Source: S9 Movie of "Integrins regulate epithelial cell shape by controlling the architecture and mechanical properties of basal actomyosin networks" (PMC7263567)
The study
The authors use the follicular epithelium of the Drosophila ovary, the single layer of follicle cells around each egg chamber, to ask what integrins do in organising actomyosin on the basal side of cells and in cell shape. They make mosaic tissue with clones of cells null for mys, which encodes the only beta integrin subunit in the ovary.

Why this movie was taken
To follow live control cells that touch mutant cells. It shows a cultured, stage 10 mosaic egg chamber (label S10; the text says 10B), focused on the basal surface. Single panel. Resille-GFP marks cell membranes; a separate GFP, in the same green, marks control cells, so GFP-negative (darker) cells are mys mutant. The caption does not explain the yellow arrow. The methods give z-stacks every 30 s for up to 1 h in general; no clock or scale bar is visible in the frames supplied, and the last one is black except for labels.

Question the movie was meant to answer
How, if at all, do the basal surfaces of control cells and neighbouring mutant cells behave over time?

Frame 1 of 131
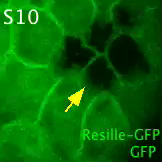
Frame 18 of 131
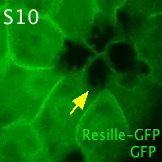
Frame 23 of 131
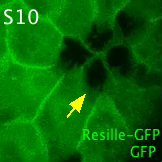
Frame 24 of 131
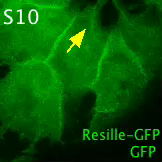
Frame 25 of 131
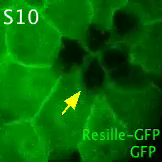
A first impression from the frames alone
Control neighbours change from rounded to wedge-shaped and form a rosette around the clone. Seen: early control cells beside the clone have rounded basal outlines. By frames 116-130 they taper to points and their Resille-marked contacts run like spokes toward the residual openings. Whole-cell outlines and vertices have moved, so thin lamellae sliding under fixed neighbours cannot be the only process. Inference: the mutant basal ends may shrink and pull, or the control cells may close the basal surface as they would around a gap, perhaps while the mutant cells keep their apical area. The late phase may therefore differ from the early one, when mutant membranes stayed nearly still.

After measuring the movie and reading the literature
Normal cells taper towards shrinking integrin-mutant cells
Around one patch of integrin-lacking cells in a fly egg chamber, the tracked contacts between normal neighbours come together as the mutant basal surfaces disappear from view, but the source paper already shows and explains this, and an unstable focal plane exaggerates the end.

Follicle cells without integrin have reduced basal faces at stage 10. Do their normal neighbours change shape with them? The decisive test, basal and apical outlines tracked together, cannot be done: the movie is a single plane.

Within that plane, all three distances between three tracked contact ends shrink in this one clone. The left neighbour's clone-facing side falls from 47 px at frame 1 to 36 at frame 60, 28 at frame 90 and 10 at frame 130; the triangle falls from 588 to 100 px2 between frames 30 and 130, while one spoke lengthens. A rigid registration could not do this. 'Rounded to wedge' is weaker: in the one cell traced, aspect ratio moves only from 1.1-1.2 to 1.33 by frame 114, and the late wedge is judged by eye.

Timing gives limited support to two phases. Left vertex to mutant node stays 40-41 px through frame 60 while opening area falls 38%. But the left side had already shortened 11 px by frame 30.

The ending is unreliable. Openings go from 485 to 41 and back to 395 px over frames 99-101, and from 0 at frame 121 to 326 at 127. A different section explains this more easily than cells closing and reopening. A lower GFP-negative patch grows meanwhile. Because mutant tips taper under overhanging controls (Fig 6C-D), a more basal plane would mimic closure. I give that rival 25% as main cause; the gradual trend over frames 60-108 makes me prefer real movement, exaggerated late.

Repetition is weak. Of four other mys movies, only S4 closes similarly: mutant area halves and the gap narrows, though its left control cell stays rounded. S6 does not close, S3 is unclear and S5 is short. In the one GFP-clone control, flanking vertices approach by about 10% without a rosette, although dark area falls 27%.

The paper already contains the event. Fig 6F-F' is this clone; Fig 6E shows a rosette with fibres aimed at the clone. The text reports anisotropic spreading (n = 50) and fibre reorientation in 80% of cases, and weighs spreading against stretching by constricting mutant cells. A reviewer proposed the pull, and the authors softened 'active spreading'. S1 Fig shows no visible apoptosis signal. Mechanism is untested here. What remains new is one measurement and a focus caveat.

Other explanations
1) Mostly optical section change: the plane drifts basally, where control edges overhang mutant tips (Fig 6C-D). For: frame 100, reopening at 121-127, growing lower dark patch; area also falls in S10. Against: gradual convergence over frames 60-108. About 25% as main cause; not excluded without z data.
2) Thin lamellae under otherwise fixed cells only. For: opening area falls 38% by frame 61 while V1-node stays 40-41 px. Against: 3 of 3 distances shrink; V1-V2 falls early as well. About 5%.
3) Registration artefact. For: rotated edge wedge. Against: a rigid transform cannot cut V1-V2 from 47 to 10 px while L1-V2 lengthens. About 3%.
4) Loss of mutant cells by death or extrusion. S1 Fig shows mys cells with nuclei and no visible Dcp-1 signal in one fixed S10 chamber, which argues against death in general, not for this clone. Extrusion untested. About 2%.
Passive pull versus active spreading: cannot tell.

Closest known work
Nearest, opened: PMC7263567, the source paper: same movie, same event, both mechanisms. Left as new: only a vertex measurement in one clone and a focus caveat. PMC7810754 (opened, passages): neighbours' basal lamellipodia plus purse string seal beneath extruding MDCK cells; similar basal closure, but dying cells in culture. PMC5520696 (opened, passages): follicular cells envelop polar cells, basally last; same epithelium, but apoptotic elimination. PMC11001887 (opened, passages): basal expansion of follicle cells; the keyword search returned no clone passage. PMC4510701 (not opened, abstract only): gap closure by crawling plus cable.

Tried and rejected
Whole-cell shape: aspect ratio rises modestly, solidity flat, cell leaves the field. Fixed-intensity dark area: contaminated by the black wedge, replaced by a relative threshold in a central window. High-frequency variance did not flag frame 100, so it is no focus test. GFP-negative area alone: also falls in the GFP-clone control, so vertex distance was used there. S4 and S6 windows are fixed and drift confounds them. Cell extrusion, apical area and force: not testable here.

